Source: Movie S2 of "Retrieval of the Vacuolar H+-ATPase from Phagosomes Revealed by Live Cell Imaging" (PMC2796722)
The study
The authors feed living Dictyostelium discoideum cells yeast, large particles that keep their shape, and use fluorescent markers to follow where the V-ATPase goes in the phagocytic pathway.

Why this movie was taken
It belongs to the part on early stages of phagosome processing. Cells (strain AX2-214) express VatM-GFP, a tagged transmembrane subunit of the V-ATPase (green), as their only fluorescent protein. Contractile vacuole membranes are also rich in V-ATPase. Cells were first incubated with TRITC-dextran (red), a fluid-phase dye, for about 4 h to label endocytic compartments; then heat-killed Saccharomyces cerevisiae were added. Some dye entered the dead yeast, so they are labelled too and appear as large orange-yellow bodies. Single merged panel, spinning-disc confocal (Perkin-Elmer Ultra View). Images on this system were taken every 0.5 or 1 s; the interval for this movie is not specified. No clock or scale bar is evident in the frames supplied.

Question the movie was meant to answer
When a cell meets a yeast particle, where is the V-ATPase label over time, and how does it relate to the endocytic dye?

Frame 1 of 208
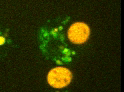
A Dictyostelium cell feeds by wrapping an actin-driven cup around a particle and sealing it into a phagosome, which must then be acidified before digestion. The proton pump for this, the V-ATPase, is reported here by its membrane subunit VatM-GFP. Other work places it in two main pools: the contractile vacuole, which expels water, and endosomes and lysosomes, which acidify ingested material. Four hours of TRITC-dextran feeding marks the endocytic pool, so a pump-bearing membrane that encloses dye is probably endosomal, while one without dye could be contractile vacuole. The movie tests when the pump reaches a yeast phagosome, and whether dye-filled endosomes come with it.

At the start, the cell lies against or very near two dead yeast, and its pump is still on internal membranes. VatM-GFP marks a fine network on the side away from the upper yeast and brighter vesicle clusters on the side between the two yeast. Several of these also carry dextran, so they are probably endosomes; the dim central area they surround may be the nucleus. Neither yeast has a VatM-GFP rim, so neither shows pump delivery. Vesicles flank the upper yeast, which could mean a cup is forming, but the plasma membrane is unlabelled, so contact and engulfment cannot be told apart yet.

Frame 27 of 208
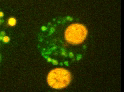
The cell is probably engulfing the upper yeast: its cytoplasm now reaches further around the particle. VatM-GFP vesicles, first seen on the cell-facing side, now also lie beneath the yeast's outer half, with a faint one near its far side from about frame 14. The yeast also shifts slightly toward the cell body while the lower yeast stays almost still and outside, so the cell may be drawing it in. Cup closure cannot be seen without a plasma membrane marker.

Uptake has not yet brought the pump to this membrane. The yeast still has no VatM-GFP rim, and a mostly vesicle-free zone separates it from the pump-bearing membranes. In other work, actin coats the cup and new phagosome, and such a coat could hold vesicles back here. Dextran-carrying endosomes come and go nearby, one bright at frame 14, but none visibly delivers pump. The fine network gives way to scattered vesicles and a band along the lower cell edge, showing how mobile these membranes are.

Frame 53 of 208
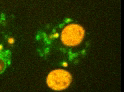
The cell still appears to be drawing the upper yeast in, but has not visibly given it the proton pump. The particle moves a little further toward the cell body, while VatM-GFP vesicles lie along both its flanks and faint ones appear near its far side. The lower yeast remains outside.

Pump-bearing vesicles now come much closer: from about frame 31 the earlier clear zone narrows, and by frames 36 to 44 some nearly touch the yeast, including dextran-positive, probably endosomal ones. They stay as separate spots that change from frame to frame rather than spreading into a rim, so proximity has not produced visible fusion. A complete, lasting actin barrier is therefore less likely, though local actin or an unsealed cup could still prevent delivery.

The neighbouring cell offers a comparison: its large dye-containing compartment, an older phagosome or a large endosome, has an unbroken VatM-GFP rim along the part in view, showing that such a rim would be detectable here.

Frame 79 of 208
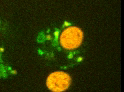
The cell is now crowding pump-bearing endosomes against the upper yeast, still without visibly inserting the pump into the membrane around it. VatM-GFP vesicles keep rearranging along the yeast's flanks. By frame 79 an elongated patch, dextran-positive at its brighter end, lies along the cell-facing side. This could be docked or clustered endosomes, possibly a prelude to fusion, but a thin dark gap remains and the patch does not extend around the particle. The far side still has no continuous label, so an incomplete cup or local actin remains possible.

Dextran-poor VatM-GFP membranes stay mainly at the cell's opposite side, where a rounded patch from about frame 70 is probably contractile vacuole. This separation suggests, but does not prove, that endosomes are the likelier pump source.

Both yeast shift in nearly the same direction, so the upper one's movement here is weak evidence for continued inward pulling.

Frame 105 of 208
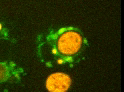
The cell is now gathering its proton pump around the upper yeast, and delivery into the phagosome membrane has probably begun. VatM-GFP vesicles, several dextran-positive, line up like beads along one flank by frame 88. By frame 101 label forms a nearly continuous crescent over the cell-facing side. On the far side, where few vesicles lie, a thin faint line takes shape between about frames 90 and 102, beside a few separate spots, so by 97 to 102 label can be traced around almost the whole yeast. The yeast moves further toward the cell body while the lower one barely shifts, so uptake is probably complete or nearly so.

The bright crescent is uneven and could largely be vesicles docked and flattened against the phagosome. The faint far-side line is harder to explain that way: pump that entered the membrane on the cell-facing side may be spreading around it, although very small docked vesicles would look similar. Bright dextran spots stay compact beside the yeast and no dye visibly bursts around it, so no single fusion is demonstrated. The dark gap seen at frame 79 could partly be unstained yeast wall, so it does not exclude pump already in the phagosome membrane.

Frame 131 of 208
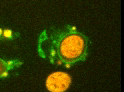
The cell has now put its proton pump into the phagosome membrane, most likely by fusion of the endosomes it had gathered there. The faint line already present on the far side closes into a complete circle by frames 109 to 114, while VatM-GFP vesicles still crowd the other sides. It is smooth and clear by 122 and stronger by 131. Vesicle clusters have been reported to gather around Dictyostelium yeast phagosomes before fusing, with Rab7 and VatM accumulating together on the membrane [PMC13143211]. Such a rim strongly suggests a sealed phagosome, now equipped to acidify.

The best candidate for fusion comes on the side facing the other yeast. Dye-bearing endosomes are pressed against the rim there at frames 119 to 121; at 122 they are gone, and a smooth pump-rich membrane encloses a crescent of dim dextran-like signal, which persists to 131. The label just outside the rim falls, but neither rim nor dye jumps in that single frame, so some endosomes may simply have left focus, and dye leaking from the yeast remains possible. Clusters on the opposite flank shrink more slowly.

Compact dextran-positive vesicles remain outside, so not all have fused. The dye-free, probably contractile vacuole membranes stay at the opposite side, making them an unlikely source.

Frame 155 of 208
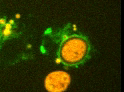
The cell keeps its proton pump on the yeast phagosome and adds to it until about frame 145, when the rim levels off. VatM-GFP vesicles crowd the membrane at frame 135, but most are gone from the flanks by 143, when the rim is closed, smooth and clearer than before. The far side gains most, approaching twice its strength at frame 122 by 155, as expected if pump goes on spreading or being delivered there. Its persistence argues for pump within the membrane rather than a passing layer of docked vesicles. Dextran-positive endosomes still arrive: two touch the rim at 155, though neither visibly fuses. The dim dye-like signal between yeast and rim slowly strengthens, while none builds up around the uningested yeast. Endosomal delivery would explain this, but dye released from the yeast inside the phagosome could too.

At the opposite side, the dye-free membranes behave like a contractile vacuole. Rounded bladders with dark lumens at frames 135 to 147 shrink into two compact, bright patches by 155. This probably reflects water expulsion, with the collapsed membrane concentrating its pump, though a focal shift could contribute. No VatM-GFP spreads into the plasma membrane there, which fits the kiss-and-run discharge described for this organelle [PMC9344532]. None visibly moves from these patches to the phagosome, supporting two separate pump pools.

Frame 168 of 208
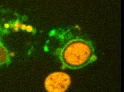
The cell is keeping its pump-rich phagosome stable while it goes on exchanging, or at least contacting, endosomes. The VatM-GFP rim stays closed to frame 168. A bright dextran-positive endosome touching the cell-facing side from frame 154 dims abruptly between 158 and 159, but a fainter dye spot stays at the same place against the rim through 168. A second endosome beneath the phagosome vanishes in the same frame and no burst of dye follows, so a shift out of focus is more likely than fusion. On the far side, a small projection at frame 159 becomes a rounded, dimly dye-filled vesicle still on the rim at 168: probably a docked or fusing endosome, though membrane budding off the phagosome for recycling would look similar. Fainter vesicles also touch the cell-facing side.

The two dye-free patches briefly draw out into an arc at frame 161, then become smaller, with fine strands nearby by 168. This fits contractile vacuole membrane returning to tubules after discharge, with no visible refilling yet.

The lower yeast remains outside without a rim, so pump recruitment is still specific to the engulfed particle.

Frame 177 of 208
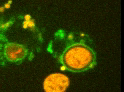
The cell is holding its proton pump on the phagosome while endosomes keep docking, and one may be merging. The VatM-GFP rim stays closed throughout. The dimly dye-filled vesicle on the far side remains rounded to about frame 175, then looks smaller and flatter against the rim by 177, as expected if it is fusing, though it could be leaving focus. On the cell-facing side, a dextran-positive endosome brightens at frames 173 to 174, where a fainter dye spot had lingered. It may be the earlier endosome returning to focus or a new arrival; either way it stays compact, so contact alone does not mean fusion.

The dye-free patches remain compact, the upper one becoming a lobed cluster and the lower one lengthening. The contractile vacuole is probably reorganising, without a clear refilled bladder.

The neighbour's pump-rimmed compartment stretches into a pump-positive tail by frames 173 to 175, then rounds up beside a separate patch at 177, possibly by membrane pinching off. Such deformability, with irregular dye-rich contents, argues against an intact yeast inside; it may hold degraded yeast or be a large endosome.

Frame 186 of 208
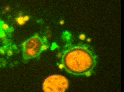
The cell keeps its phagosome charged with proton pump while endosomes stay docked, and this interval argues against quick fusion. The VatM-GFP rim remains closed, but the far-side vesicle that seemed to flatten at frame 177 did not clearly merge: small bumps and a patch line that stretch of rim at frames 179 to 181, and a rounded, dimly dye-filled vesicle sits there from 183 to 186. Either it persisted or another replaced it, so my suggestion of fusion is weakened. The bright dextran-positive endosome on the cell-facing side also stays compact, consistent with tethering or slow, selective exchange.

The dye-free patches contract into two compact bodies without a visible bladder, so the contractile vacuole is probably still between filling cycles.

In the neighbour, the pump-rimmed compartment is drawn to a point at frames 179 to 183, then becomes blunter while moving toward our cell. Motor pulling or cytoplasmic flow could do this. Its clustered endosomes include a large round one at 181, possibly from fusion between endosomes.

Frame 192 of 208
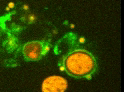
The cell is reshaping its contractile vacuole network while the phagosome keeps its pump. From the lower dye-free patch, a thin VatM-GFP strand reaches toward the phagosome rim at frames 187 to 188, then shortens by 189 with no visible transfer of label. By 191 to 192 the two patches are joined by an arc around a dark space. This shows the compact bodies can reconnect, and could be a bladder starting to refill, though the outline is incomplete and tubules curving around cytoplasm would look similar.

The phagosome rim stays closed, and the bright dextran-positive endosome remains docked and compact. Beside it sits a small pump-positive vesicle with little or no visible dye, so not every membrane docked here is a dye-filled endosome; whether it comes from the endosomal or the contractile vacuole pool cannot be told. The far-side vesicle looks smaller at 192, but given its earlier reappearance, this does not establish fusion.

In the neighbour, two touching dextran-positive endosomes separate from frame 186 to 188, so contact can be reversible. Its pump-rimmed compartment loses its pointed shape and rounds up, with VatM-GFP vesicles clustered densely on the side facing our cell, probably tethered there.

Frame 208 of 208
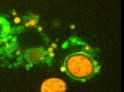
The cell ends the movie with its yeast phagosome still fully rimmed by proton pump and still contacting endosomes. The rim holds a steady strength, as if delivery and any retrieval are balanced, while the dim dye-like signal inside it continues to strengthen slightly. Several dimly dye-filled vesicles occupy the far side, changing from two separate bumps at frames 195 to 197 to a small cluster by 208, and another sits on the lower edge from 203. The bright dextran-positive endosome stays compact throughout, so contact lasts without visible fusion. The uningested yeast, although the cell lay close against it for much of the movie, never gains a rim, linking pump delivery to uptake.

The contractile vacuole network opens from its arc into a flatter strand and a compact body. No bladder rounds up, which weakens my refilling suggestion at frame 192. Its strand passes near the phagosome without visibly joining it, so endosomes remain the likelier pump source.

In the neighbour, the pump-rimmed compartment loses its bright dye clumps and sharp rim by 208, probably because the focal plane now grazes its membrane. Its bright, largely dye-free patch curves around a dark space, possibly a filling contractile vacuole.

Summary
A Dictyostelium cell takes up a particle, then converts the new phagosome into an acidifying compartment by giving its membrane the V-ATPase. Here VatM-GFP begins on internal membranes, and neither yeast has a rim (frame 1). As the cell probably engulfs the upper yeast, pump-bearing vesicles, several dextran-positive, close in (frames 31 to 79) and form a crescent on the cell-facing side by 101. A faint thin line appears on the far side between about 90 and 102, and the circle is complete by 109 to 114. The rim is smooth and clear by 122, strengthens until about 145 and persists to 208. Delivery is therefore gradual, most likely by successive fusion of the gathered endosomes; frames 121 to 122 hold the best candidate event, not proof. Later endosomes still dock. Dextran-poor, probably contractile vacuole membranes stay mainly opposite: bladders at 135 to 147 collapse to compact patches by 155, then form strands and arcs. The uningested yeast gains no rim. With no clock or stated interval, frame numbers cannot be converted to time; at 0.5 to 1 s, the build-up from frame 90 to 145 would take about 28 to 55 s.

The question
The movie answers this partly. For pump location the answer is clear: VatM-GFP moves from vesicles (frame 1), to vesicles close to the yeast (79), to a crescent with a faint far-side line (101), to a closed, lasting rim (109 to 208). The relation to dye is less certain. Many approaching vesicles carry both pump and dextran, which favours endosomes as the source. A dim dye-like signal inside the rim builds up slowly to the end, with no such rise around the uningested yeast. Other work shows dextran from endosomes collecting between yeast and phagosome membrane after fusion [PMC13143211]. However, the yeast itself contains dye that could leak into the phagosome, and no dye burst is resolved. Without a plasma membrane marker, the delay between cup closure and pump arrival is unknown. VatM-GFP reports pump position, not acidification.

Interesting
1. The far side gains a faint, thin rim while vesicles crowd mainly the cell-facing side. Pump may enter where endosomes dock and then spread within the membrane. Confidence is moderate for the sequence, low for the cause, since tiny vesicles could deliver it directly. In a companion movie of another cell (Movie S1), the actin coat is largely lost before pump gathers on the cell-facing side, so actin loss may set the start. Test by bleaching part of the rim, and by imaging VatM-GFP with actin and plasma membrane markers.

2. One bright dextran-positive endosome stays compact at the rim from about frame 173 to 208, perhaps since 154. It may be tethered or too old to fuse: elsewhere, macropinosomes fused with phagosomes efficiently only when young [PMC13143211]. Confidence is high for prolonged contact in this plane, low for the mechanism. Test with dextran pulses of different ages, fast three-dimensional imaging and SNARE mutants.

3. A dye-free strand nears the phagosome at 187 to 188 without visible label transfer, so contractile vacuole and phagosome may keep separate pump pools despite proximity. A small dye-poor vesicle docked nearby from about 185 has an unknown origin, so confidence is only moderate. Test with a contractile-vacuole-specific marker and photoactivatable VatM switched on only in that network.

